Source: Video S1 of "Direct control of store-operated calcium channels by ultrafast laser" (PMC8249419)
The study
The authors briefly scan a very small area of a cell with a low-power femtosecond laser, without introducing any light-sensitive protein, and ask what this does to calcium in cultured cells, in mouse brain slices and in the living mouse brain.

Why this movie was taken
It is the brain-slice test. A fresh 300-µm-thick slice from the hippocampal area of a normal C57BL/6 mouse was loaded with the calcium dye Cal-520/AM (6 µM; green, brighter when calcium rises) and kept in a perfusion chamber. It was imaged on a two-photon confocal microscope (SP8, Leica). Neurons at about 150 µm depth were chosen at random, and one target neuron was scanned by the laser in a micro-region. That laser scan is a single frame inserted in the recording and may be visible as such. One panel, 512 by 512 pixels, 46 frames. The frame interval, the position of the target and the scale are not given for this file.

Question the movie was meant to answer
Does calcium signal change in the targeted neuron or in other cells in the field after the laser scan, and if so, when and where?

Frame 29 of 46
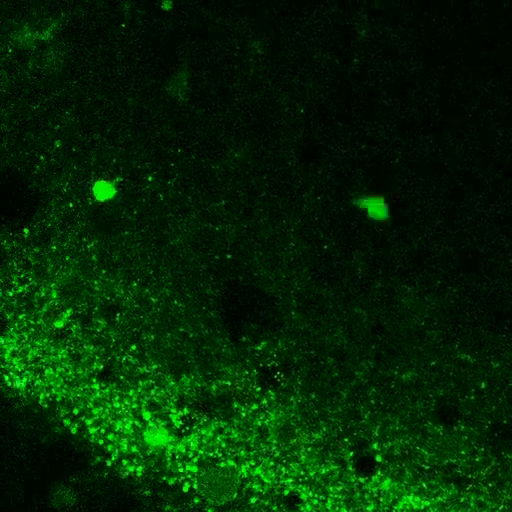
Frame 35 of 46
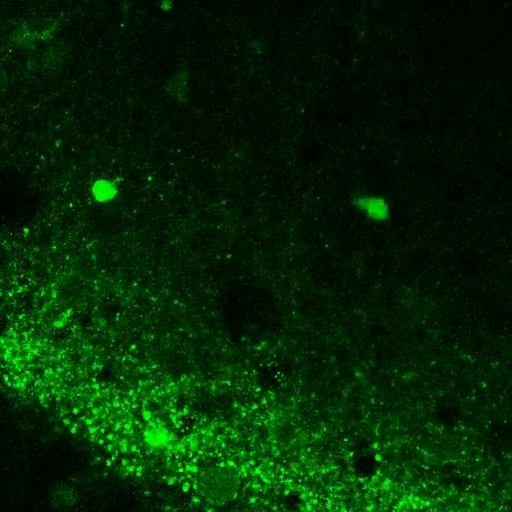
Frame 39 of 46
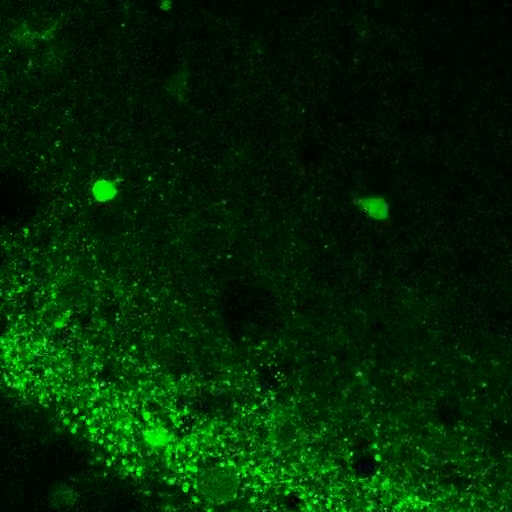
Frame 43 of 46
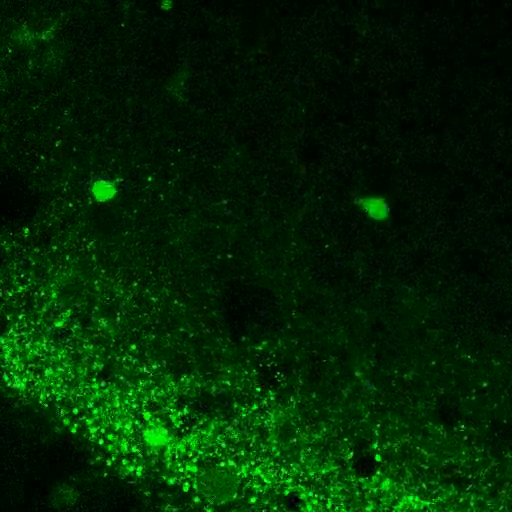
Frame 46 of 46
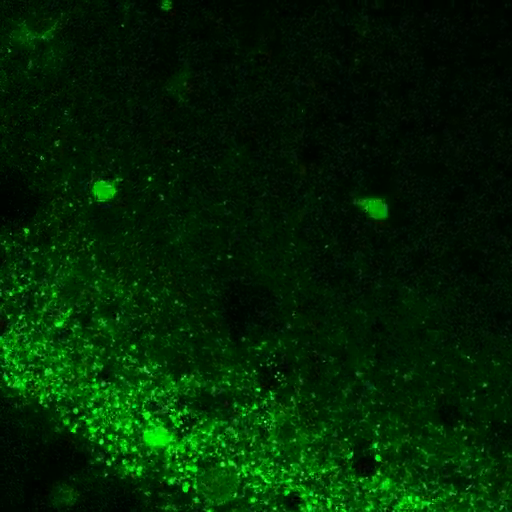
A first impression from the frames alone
A distant second cell ignites about 20 frames after the first and stays raised. Frames: the soma is faint through frame 26 (and frame 27 by the notes), rises abruptly in frame 28, exceeds four times rest in frame 29 and never returns to rest. No loaded soma or neuropil between the two cells lights up. Established: a direct synapse acts in milliseconds, and a diffusing messenger would normally recruit nearer cells first. Inference: the long silent delay followed by a steep start suggests a threshold process, such as recruitment into sustained firing, a relay through unloaded or out-of-plane cells, or slow excitotoxic or glial build-up. Independent deregulation, delayed direct light damage and spontaneous activity remain possible.

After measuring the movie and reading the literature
Distant brain cell lights up late, then stays
In one mouse brain slice, one cell about ten cell-widths from the first responder brightened abruptly some 22 frames after a laser scan and stayed bright; the paper already reports delayed rises in neighbouring cells, and this movie cannot show whether the laser caused this one.

The tests that would settle the cause, sham or unscanned slices and blockers, do not exist in this paper's movies. What follows is one event in one slice.

The laser scan is frame 6. A soma at the left brightens within three frames. A second soma, about ten soma diameters away, stays at rest through frame 27, reaches 3.9 times rest by frame 29 and is still 3.1 times rest at the end. The image does not move, static specks do not brighten and this cell is not saturated. The late rise is real. Of five loaded somata outlined besides the first responder, only this one does it; the others gain 2-12%.

Three details need correcting. The half-bright frame 28 is a compression average of its neighbours, so onset lies between 27 and 29. The lit box in frame 6 is centred in the image and probably does not mark the target. And the rise is not wholly solitary: the fading first cell re-rises over frames 27-29, the largest step among 42 bright spots, and a star-shaped object rises 1.5-fold from frame 30. Nothing visible crosses the gap.

Recruitment through cells or fibres that are unlabelled or out of plane fits best, at about even odds. A spontaneous or stress-related rise remains the main rival, since there are five frames before the scan. The first reader's threshold idea fits the steep onset, but steepness does not separate these causes.

In the living-brain movie, abrupt rises in 11 other cells cluster after the scans: 2 of 11 after the first, 7 of 11 after the second, none in two later windows. That favours a link to the scan, in another preparation. Against my doubt about waves, latency grew with distance after the first scan (Spearman 0.64, 10 cells), though not after the second (-0.17, 8 cells). The far responses there mostly return to rest, so the lasting plateau does not repeat.

The paper already reports neighbour rises after the target, citing this movie. Fig. 7c shows abrupt late rises, two with plateaus, and Fig. 7d plots delays up to about 45 s. An older femtosecond study saw non-touching cells respond and warned of spontaneous activity. What remains is a detail: a silent interval, no visible front, and a near-simultaneous re-rise of the first cell. It could mean a shared event instead of a wave, but one compressed recording cannot show it. The finding is real and ordinary for this paper.

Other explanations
1. Spontaneous or independent rise (slice stress, unhealthy cell, seizure-like activity); about 28%. For: five pre-scan frames, 22-frame latency, no recovery, only 1 of 5 other somata. Against: late rises in Fig. 7c, and S2's clustering after scans, though S2 is another preparation.
2. Slow diffusing messenger (ATP, glutamate, potassium), possibly glial; about 12%. For: astrocyte waves reach far over seconds; in S2 latency rises with distance after scan 1 (10 of 11 cells, Spearman 0.64, p 0.047), the paper's wave reading. Against: no front in S1, the nearer soma at (177,86) hardly changes, and S2 scan 2 shows no distance trend (8 of 11 cells, -0.17, p 0.69).
3. Damage or build-up from imaging light; about 8%. For: continuous scanning, lasting rise. Against: the other 4 outlined somata show no comparable rise.
4. Focus, gain or compression making the rise; under 2%. Compression does make the half-bright frame 28.

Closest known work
PMC8249419 (source, opened): nearest. Same method and slice test; delayed, abrupt, sometimes sustained neighbour rises plotted against distance. Left over here: one cell with a 22-frame silent interval, no visible front, and a roughly simultaneous re-rise of the first cell.
PMC2324058 (passages read): a femtosecond pulse on one GH3 cell was followed by oscillations in neighbours not necessarily touching; authors suspect a released factor and warn of spontaneous oscillations. Differs: cultured pituitary line, no late plateau.
PMC5640625 (passages read): in cultured astrocytes a persistent near response and a transient far one carried by ATP at about 9 µm/s. Differs: mechanical stimulus, visible front, far response transient.
PMC5595839 (listing only): astrocyte photostimulation raises hippocampal pyramidal firing; a possible relay, untested here.

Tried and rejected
Drift/focus (no more than 0.1 px); gain (static puncta); saturation of the second cell; scan box as target position (centred); travelling front on the path (none); frame 28 as a real half-way value (a blend). Went against my reading: S2 scan 1 latency grows with distance, although slow baseline drift in S2 makes some late threshold crossings doubtful; 3 of 11 S2 cells never crossed threshold after scan 2; the soma at (177,86) steps up 14% in frames 7-27 relative to pre-scan, so it is not strictly flat after the scan. Seven literature searches (25-29 include them) found no paper on a scan-evoked late distant plateau; a limited search.

